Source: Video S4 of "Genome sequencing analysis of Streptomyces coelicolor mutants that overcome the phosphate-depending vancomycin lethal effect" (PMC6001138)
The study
The author selects mutants of the soil bacterium Streptomyces coelicolor that grow with vancomycin in high-phosphate medium, sequences their genomes to find the mutations, and tests the strains' resistance and growth.

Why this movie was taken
It is one of six films, one each for parental strains W1 and W2 and mutants L1, L2, L4 and L5. This one shows L2, derived from W1 (strain M145 carrying the pVJ-neo reporter plasmid). L2 has a point mutation in SCO1213 (Val120 to Gly), a homolog of the Staphylococcus aureus cell-wall gene gatD. Spores were loaded into a CellASIC ONIX microfluidic plate (B04A) under a constant flow of TSB medium, without vancomycin. Single panel, transmitted light (the text says phase contrast, the caption bright field), 100x objective; no fluorescent marker. One image every 10 min for 20 h (121 frames), played at 4 frames per second. No clock or scale bar is visible in the frames supplied; the scale is not given.

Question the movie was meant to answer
How do spores of this strain grow over 20 h without antibiotic, for comparison with the parental and other mutant strains?

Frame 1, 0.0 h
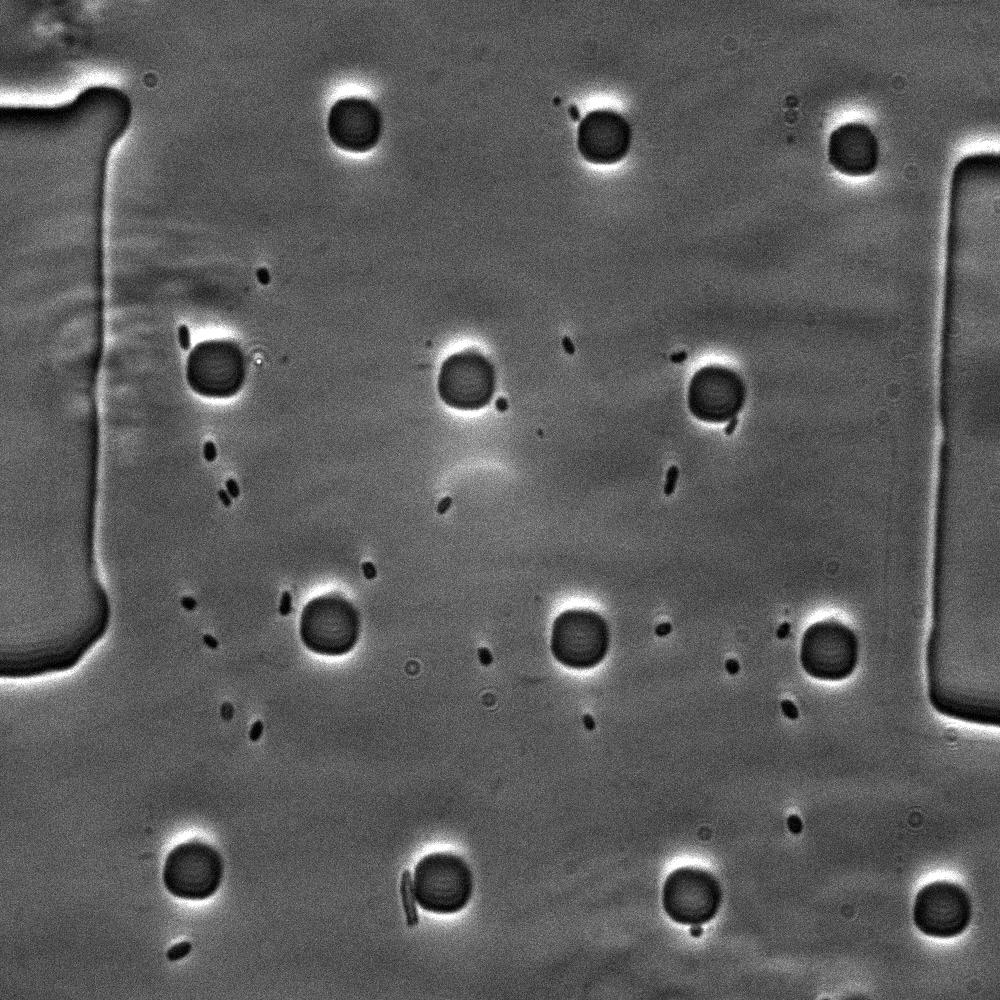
The system is a scattered population of *Streptomyces coelicolor* L2 spores, held in a shallow chamber between support posts and fed with flowing TSB. In this species, a spore normally takes up water, restarts metabolism, swells and pushes out one or more germ tubes. These grow by inserting new peptidoglycan at their tips, where DivIVA organises the growth machinery, and then branch into a multinucleate mycelium with only occasional cross-walls.

L2 carries Val120Gly in SCO1213, a homolog of GatD, which in *S. aureus* works with MurT to amidate the peptidoglycan precursor lipid II. With no vancomycin present, the film asks whether this strain's spores germinate and extend normally, or whether the mutation probably carries a growth cost even without the drug.

At the start, the spores are ungerminated: roughly two dozen small ovoid cells lie singly or in pairs, and none shows a clear germ tube. The pairs could be spores still joined from their parent chain. Most spores look phase-dark; in other work, dormant spores are phase-bright and darken as they hydrate, so germination may already have begun, though focus could also explain this. One longer rod against a post may be a hyphal fragment or an unseparated spore chain.

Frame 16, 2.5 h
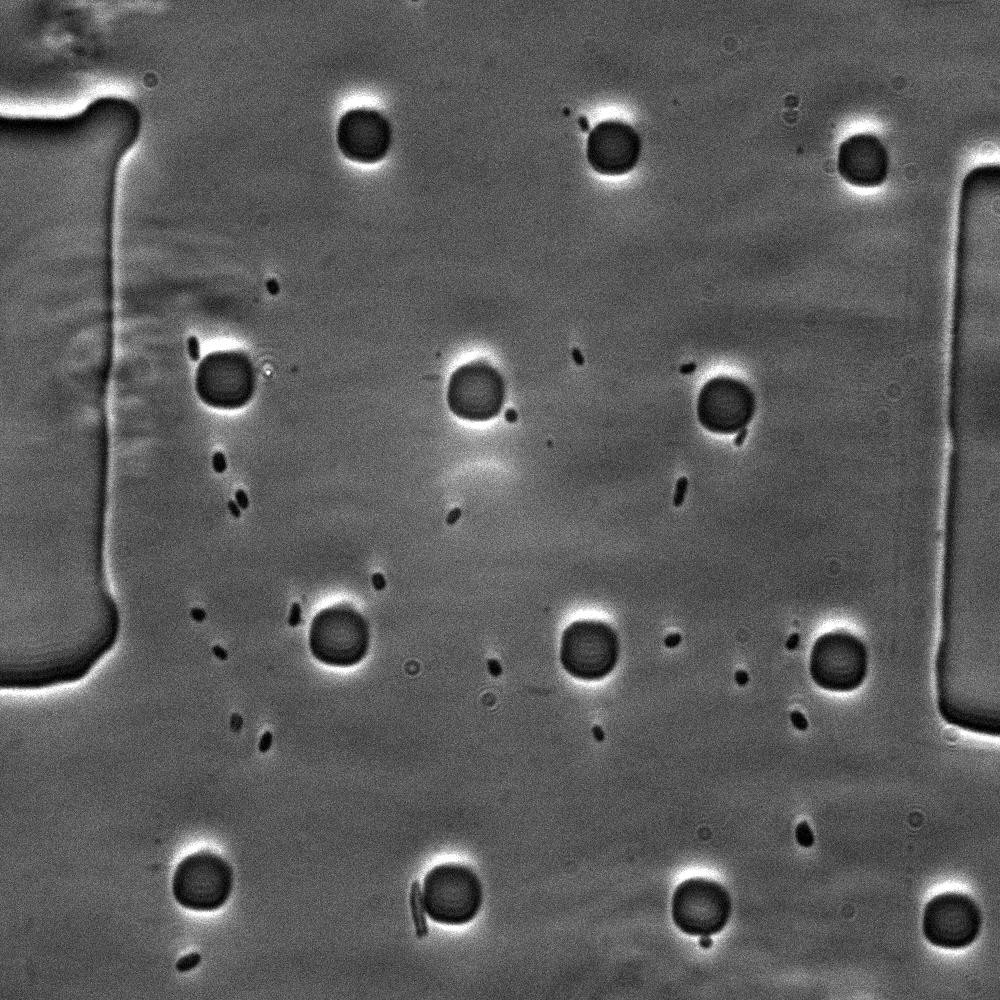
The L2 population is still before outgrowth, but one spore has left dormancy. After 2.5 h in flowing TSB none has a clear germ tube, and nearly all keep the size and outline they had at the start. The spore near the lower right posts is the exception: its outline area has risen steadily, by about half, and one pole has become pointed. Its neighbours do not change, so focus cannot explain this; it is swelling and probably setting up its first growing tip. The spore below the left-hand post has enlarged by perhaps a sixth, which may be the start of the same process.

Other spores may be busy internally, rehydrating, resuming transcription and protein synthesis, and loosening the spore wall before DivIVA-directed growth is set up; none of this can be seen without a marker. In other work, *Streptomyces* spores darken, swell and then emit a tube over several hours [PMC5693915], so this delay does not yet point to a cost of the SCO1213 mutation.

The long rod beside its post has not measurably lengthened, so it is less likely to be an actively growing hyphal fragment; it may be inactive or dead.

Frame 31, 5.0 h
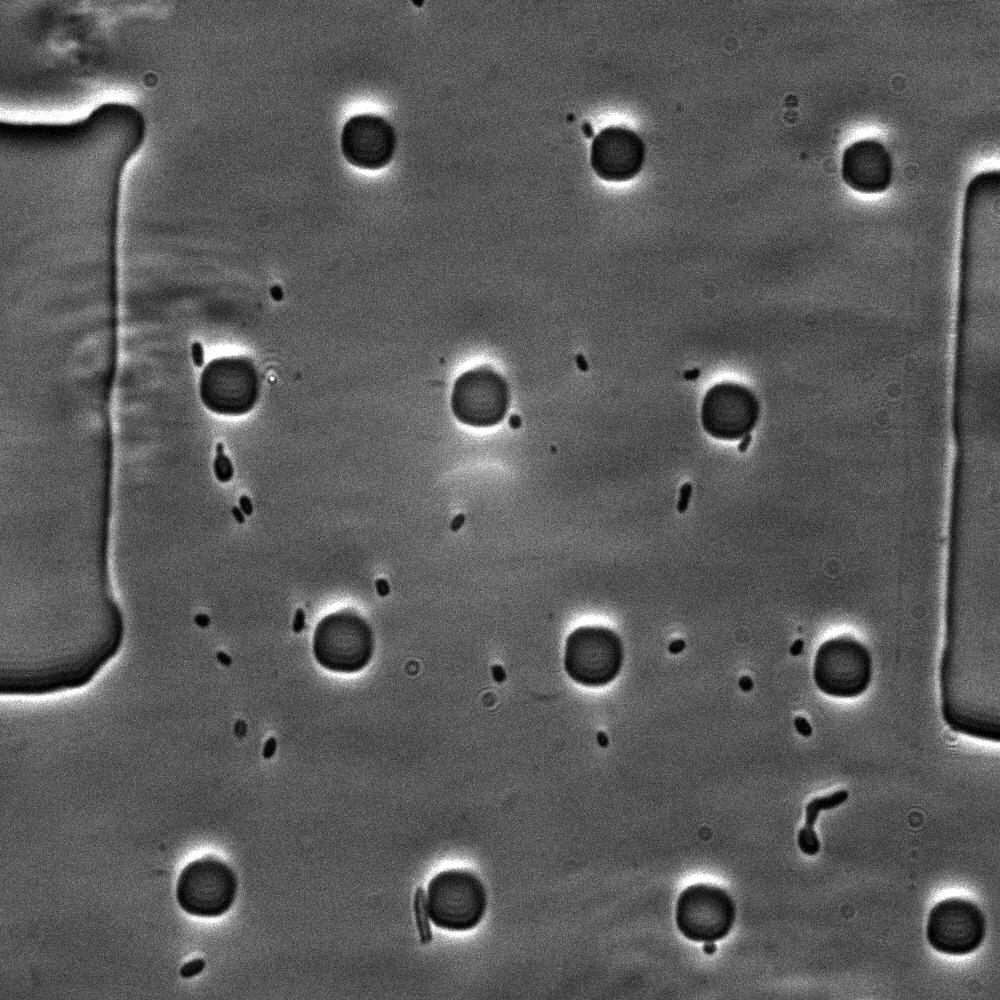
Two L2 spores have now broken dormancy and set up polar growth, so the mutant can build a germ tube wall without the drug. The spore near the lower right posts went first: its pointed pole became a bump at about 3 h and a short tube by about 4 h, and the tube is now over two spore lengths long, with a narrow neck and a sharp bend. The bend probably records a shift in the tip's growth direction, since no post or wall stands there, though flow could contribute.

The second spore, below the left-hand post, first swelled to nearly twice its starting outline area, became pointed at about 4.7 h and now carries a short tube. DivIVA probably marks both new tips, directing peptidoglycan insertion there while the spore body stays ovoid.

The other spores show no clear tube, so germination is strongly asynchronous. The parental W1 film shows the same pattern, with only a few of its many spores bearing tubes at 5 h, so the unevenness need not come from SCO1213. The long rod remains unchanged.

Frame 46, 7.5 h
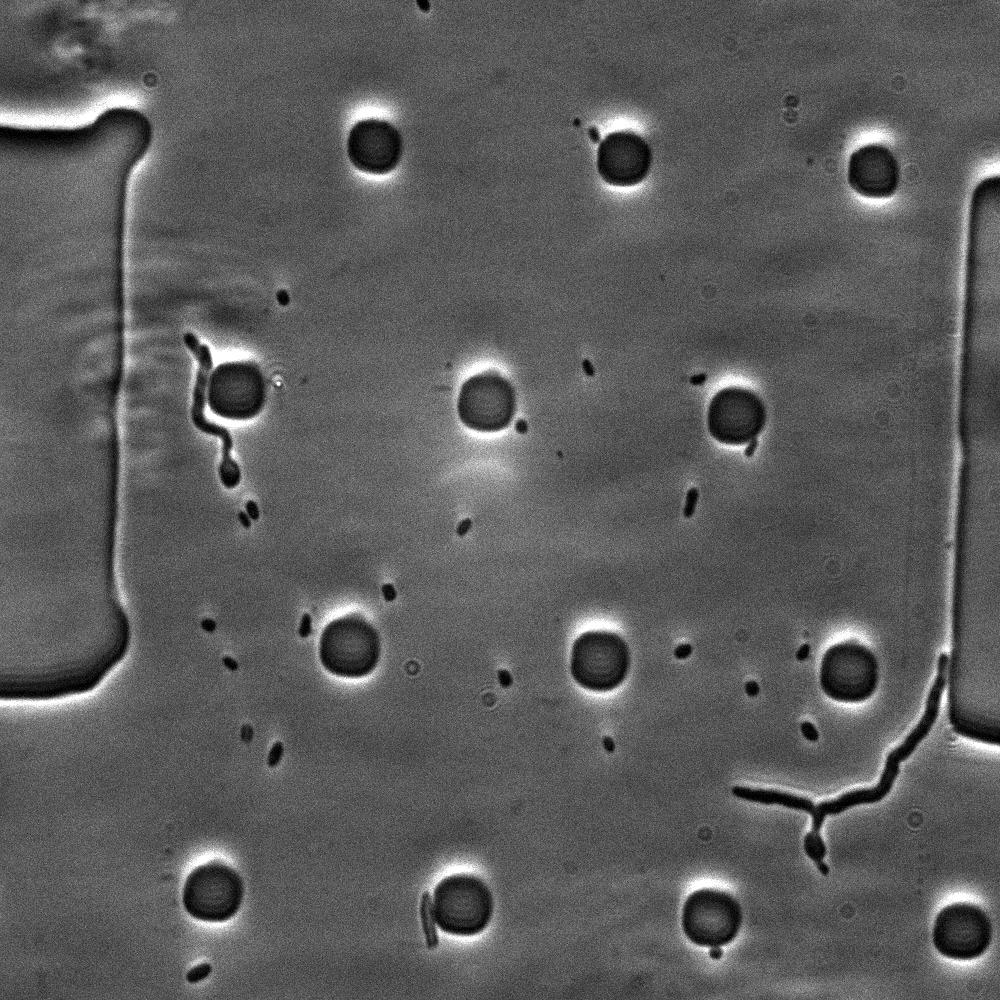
The two L2 germlings are becoming young mycelia by adding growing tips. The spore near the lower right posts lengthened its leading tube by about six spore lengths, slightly faster toward the end, and its tip reached the chamber wall at about 7.5 h. It formed a side bump at the elbow around 6.3 h, which became a true branch by 6.7 h and grew at about the leader's pace. The spore has since begun a second tube at its opposite pole.

The branch left the outer side of the elbow, where *Streptomyces* branches are reported to arise preferentially; DivIVA probably founded it there, from a focus split off the passing tip, as most branches start in other work [PMC3297577]. The hypha evidently makes enough wall precursor for several tips at once, arguing against a severe cost of SCO1213 Val120Gly in this germling.

The left-hand germling turned along its post and reached the neighbouring spore by about 7.0 h; contact probably steers it. It then passed or pushed that spore.

A third spore, below the left-hand germling, has begun to swell, its outline area up by about a quarter since 5 h, and another beside a central post may be starting. Most other spores and the rod stay visibly unchanged.

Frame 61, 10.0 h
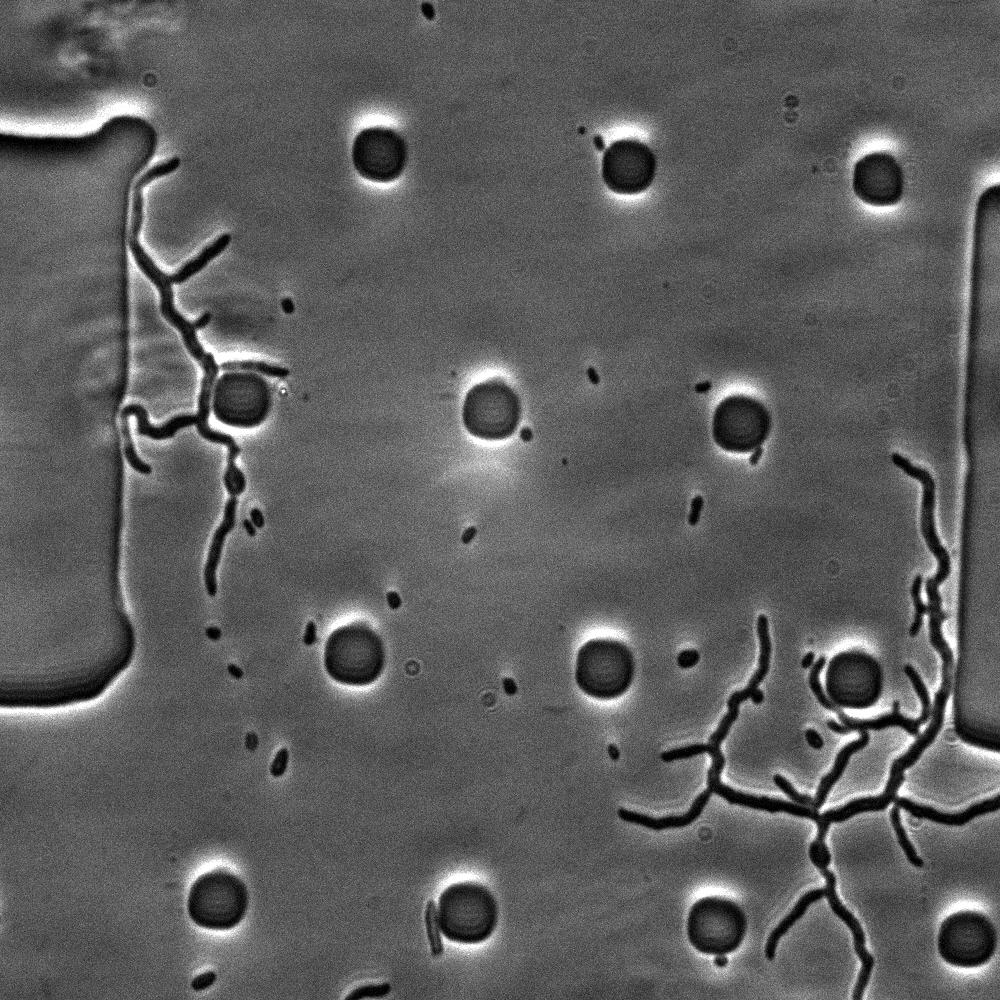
The two L2 germlings have shifted from elongating a few tubes to branching throughout, so wall growth now accelerates mainly by adding tips. The right-hand germling goes from three tips to about a dozen or more. Its first new branches rise well behind the leading tips, one at a bend by 8.0 h and others near the spore neck and along the leader by 8.3 to 8.7 h. In other work, fragments of the DivIVA complex left behind by an advancing tip seed such branches [PMC3297577]; that probably operates here.

The left-hand germling follows later, branching beside its post by 8.3 h and opening a tube at the spore's opposite pole by about 8.8 h. Its leader follows the chamber wall, then turns away. A right-hand hypha met an ungerminated spore at about 9.2 h and grew past it; the knob there is that spore, not a branch.

A hypha entering at the lower edge shows growth beyond the field. Two further spores are swelling without a tube: the one beside a central post has nearly doubled its starting outline area and the one below the left-hand germling has grown by over half. They have evidently left dormancy, while most other visible spores remain unchanged, so the limit appears to be germination rather than outgrowth.

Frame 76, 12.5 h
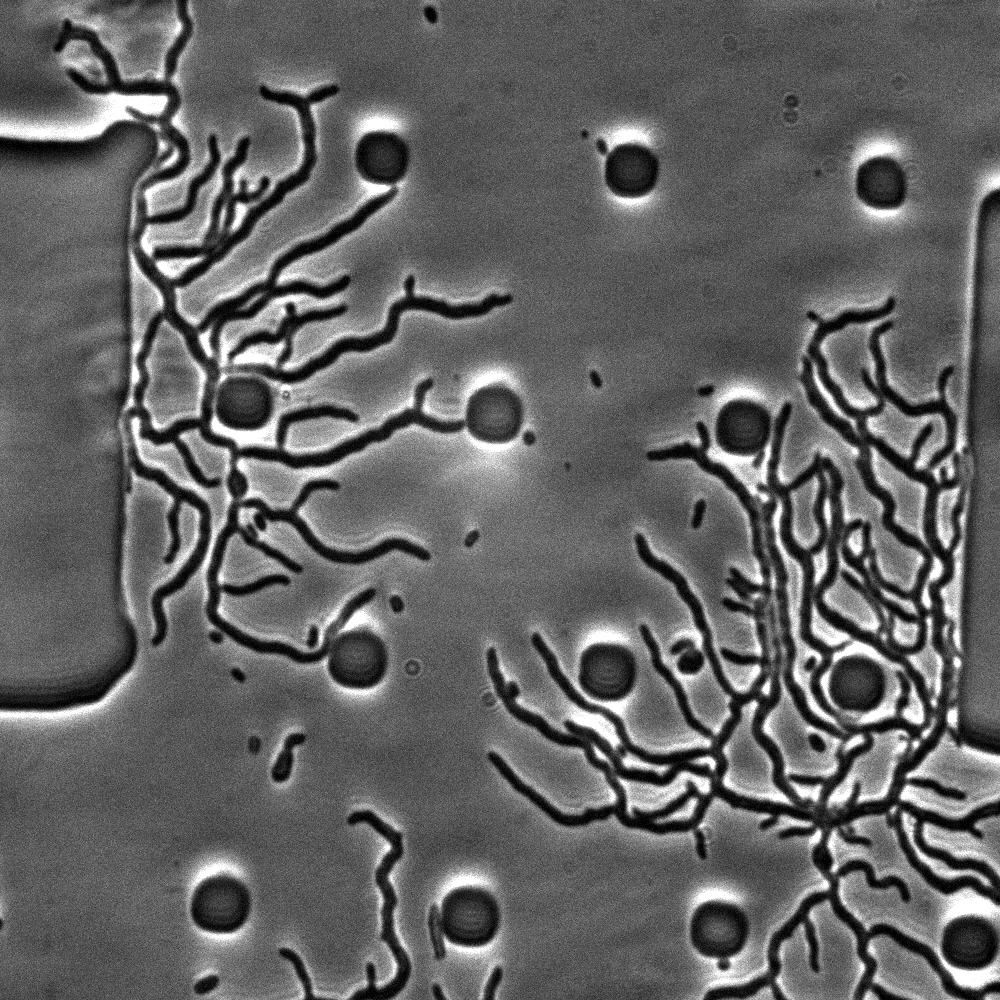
The two L2 mycelia are in a self-amplifying phase: leading tips keep their pace while the number of tips climbs steeply. The leading hypha running up the middle of the right-hand mycelium extends at a nearly steady rate until it reaches a post near 12 h, yet that mycelium goes from about a dozen tips to several dozen. The left-hand one follows, fanning into open space and rounding the chamber corner. DivIVA foci probably keep founding tips along older hyphae, as in the late side shoots on the near-parallel hyphal bundle. At one left-hand tip a T shape forms in two steps: the tip turns sharply by about 12.2 h, then a bump on the outer corner grows out as the opposite arm by 12.3 h. This is a branch at a fresh bend rather than an even division of the visible tip. Such growth demands much peptidoglycan precursor, further arguing against a severe cost of SCO1213 Val120Gly.

The two spores that had been swelling for hours now put out tubes. The one below the left-hand mycelium becomes pointed by about 11.7 h and bears a bent tube by 12.5 h; the other, beside a post, buds at about 12 h. They were therefore slow rather than dead, with a long gap between swelling and tip formation, though many other spores remain dormant or inviable.

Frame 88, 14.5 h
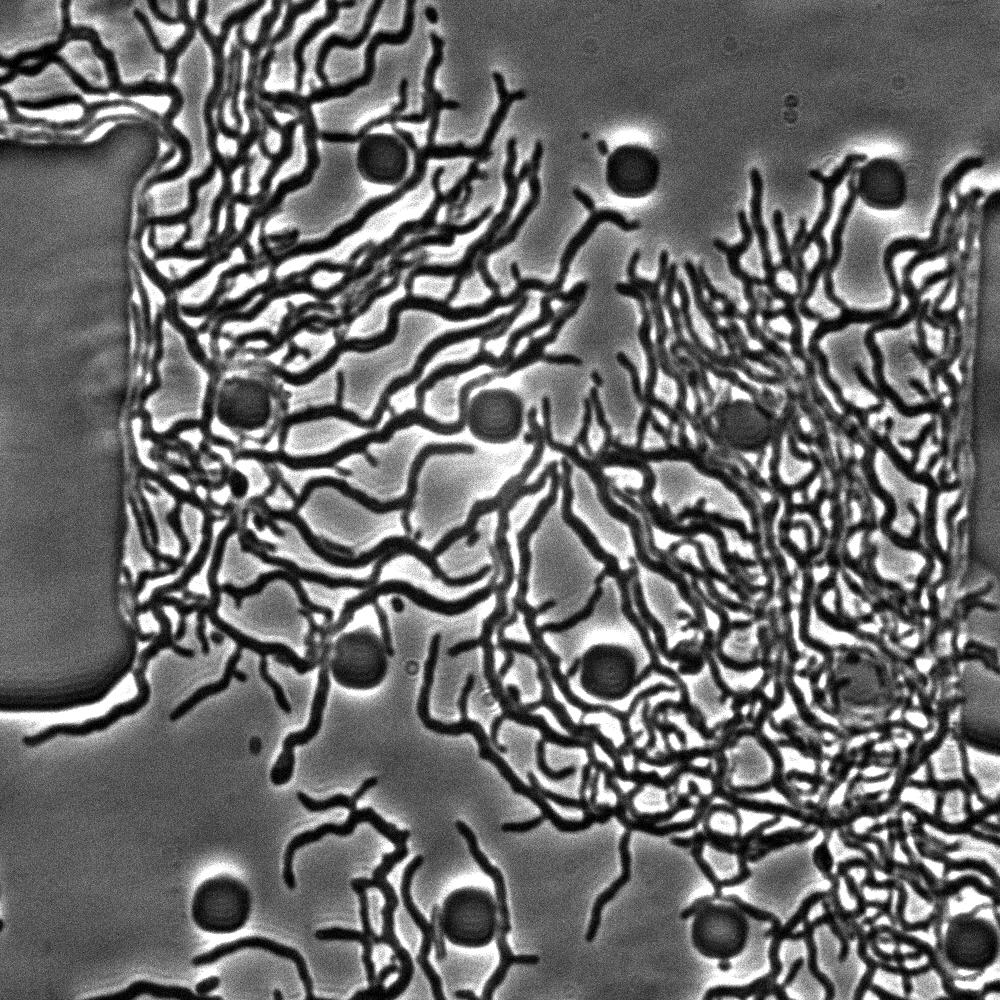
The two L2 mycelia have filled most of the space between them and met. Their leading tips keep a steady pace while side branches fill in behind. The fronts converge beside the central post at about 13.8 to 14.2 h, and neither visibly retreats: hyphae run alongside or cross, and fusion cannot be judged here.

Hyphae now overlie or underlie two right-hand posts. One has bent into the right chamber wall since about 12.8 h, and as it advances a shaded boundary recedes from it along the wall; more tips enter near it by about 14.3 h. Turgor-driven tips are probably wedging polymer from glass, with the gap opening around them.

Forked ends recur. One left-hand tip shows two close arms at about 12.7 h, just short of a spore, within one 10 min step. The tip complex could have split evenly, but a branch founded just behind the tip, as in the earlier T shape, is equally possible. Nothing here links forking to SCO1213.

The late spore below the left mycelium is viable: its tube has grown up to that mycelium by about 14.2 h.

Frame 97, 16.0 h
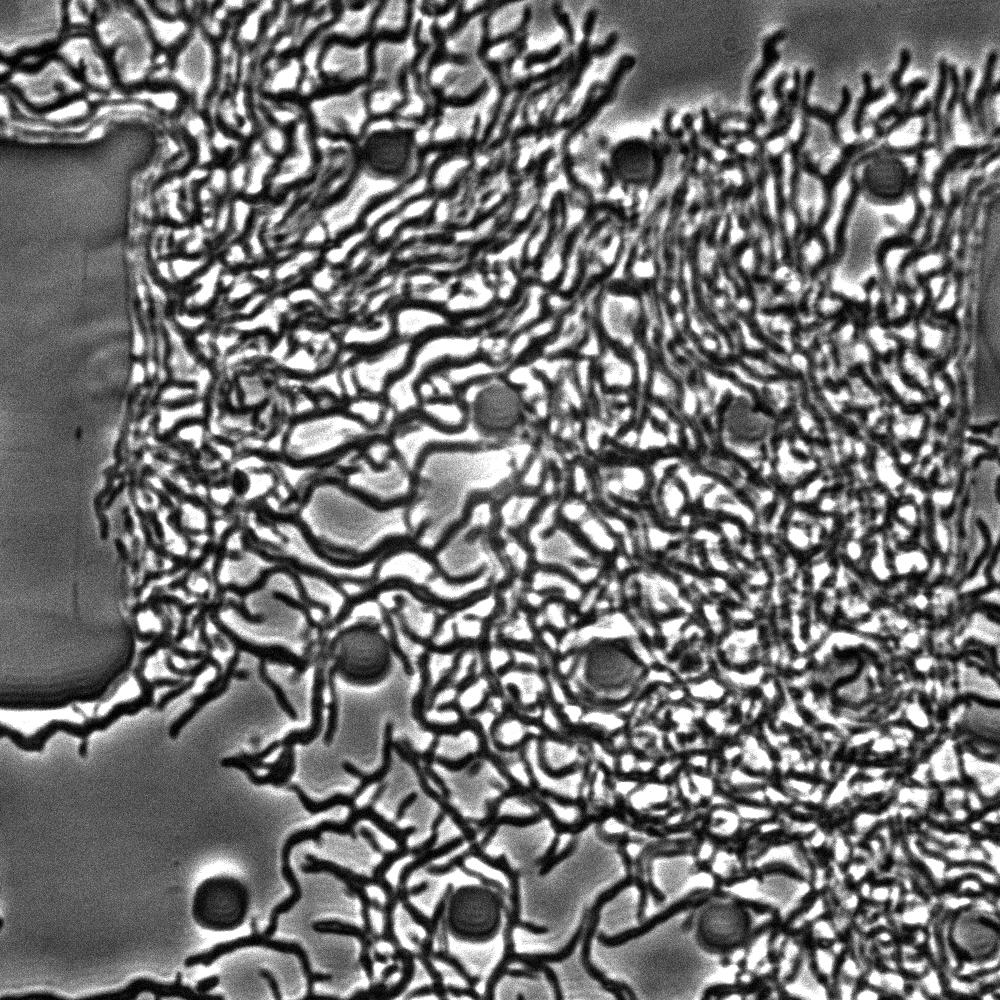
The L2 mycelia are merging into one mat, with growth now split between an advancing edge and a crowded interior. Across the upper gap their tips meet at about 14.8 h; many right-hand hyphae then run past the post in near-parallel files, while side branches fill the spaces behind. Neither front visibly avoids the other.

Not every tip keeps pace. One hypha ending just below the central post hardly lengthens throughout, and several tips below the left mycelium advance little. Their DivIVA complexes may have weakened, or local crowding or nutrient depletion may restrain them.

A hypha penetrates the left wall's edge from about 15.2 h, and others spread over the nearby post. At 15.5 h a faint straight boundary appears inside that wall, several hyphal widths ahead of the tip, and it lengthens along the wall by 16.0 h. The polymer is probably peeling from the glass ahead of the hyphae, which strengthens the case for turgor-driven wedging.

The late-germinating spore below the left mycelium opens a second outgrowth from its opposite pole at about 15.0 h, and another shoot leaves near its neck by about 15.3 h. Both creep past the neighbouring spore, which has not changed, and converge by 16.0 h. A slow starter thus becomes a multi-tipped germling.

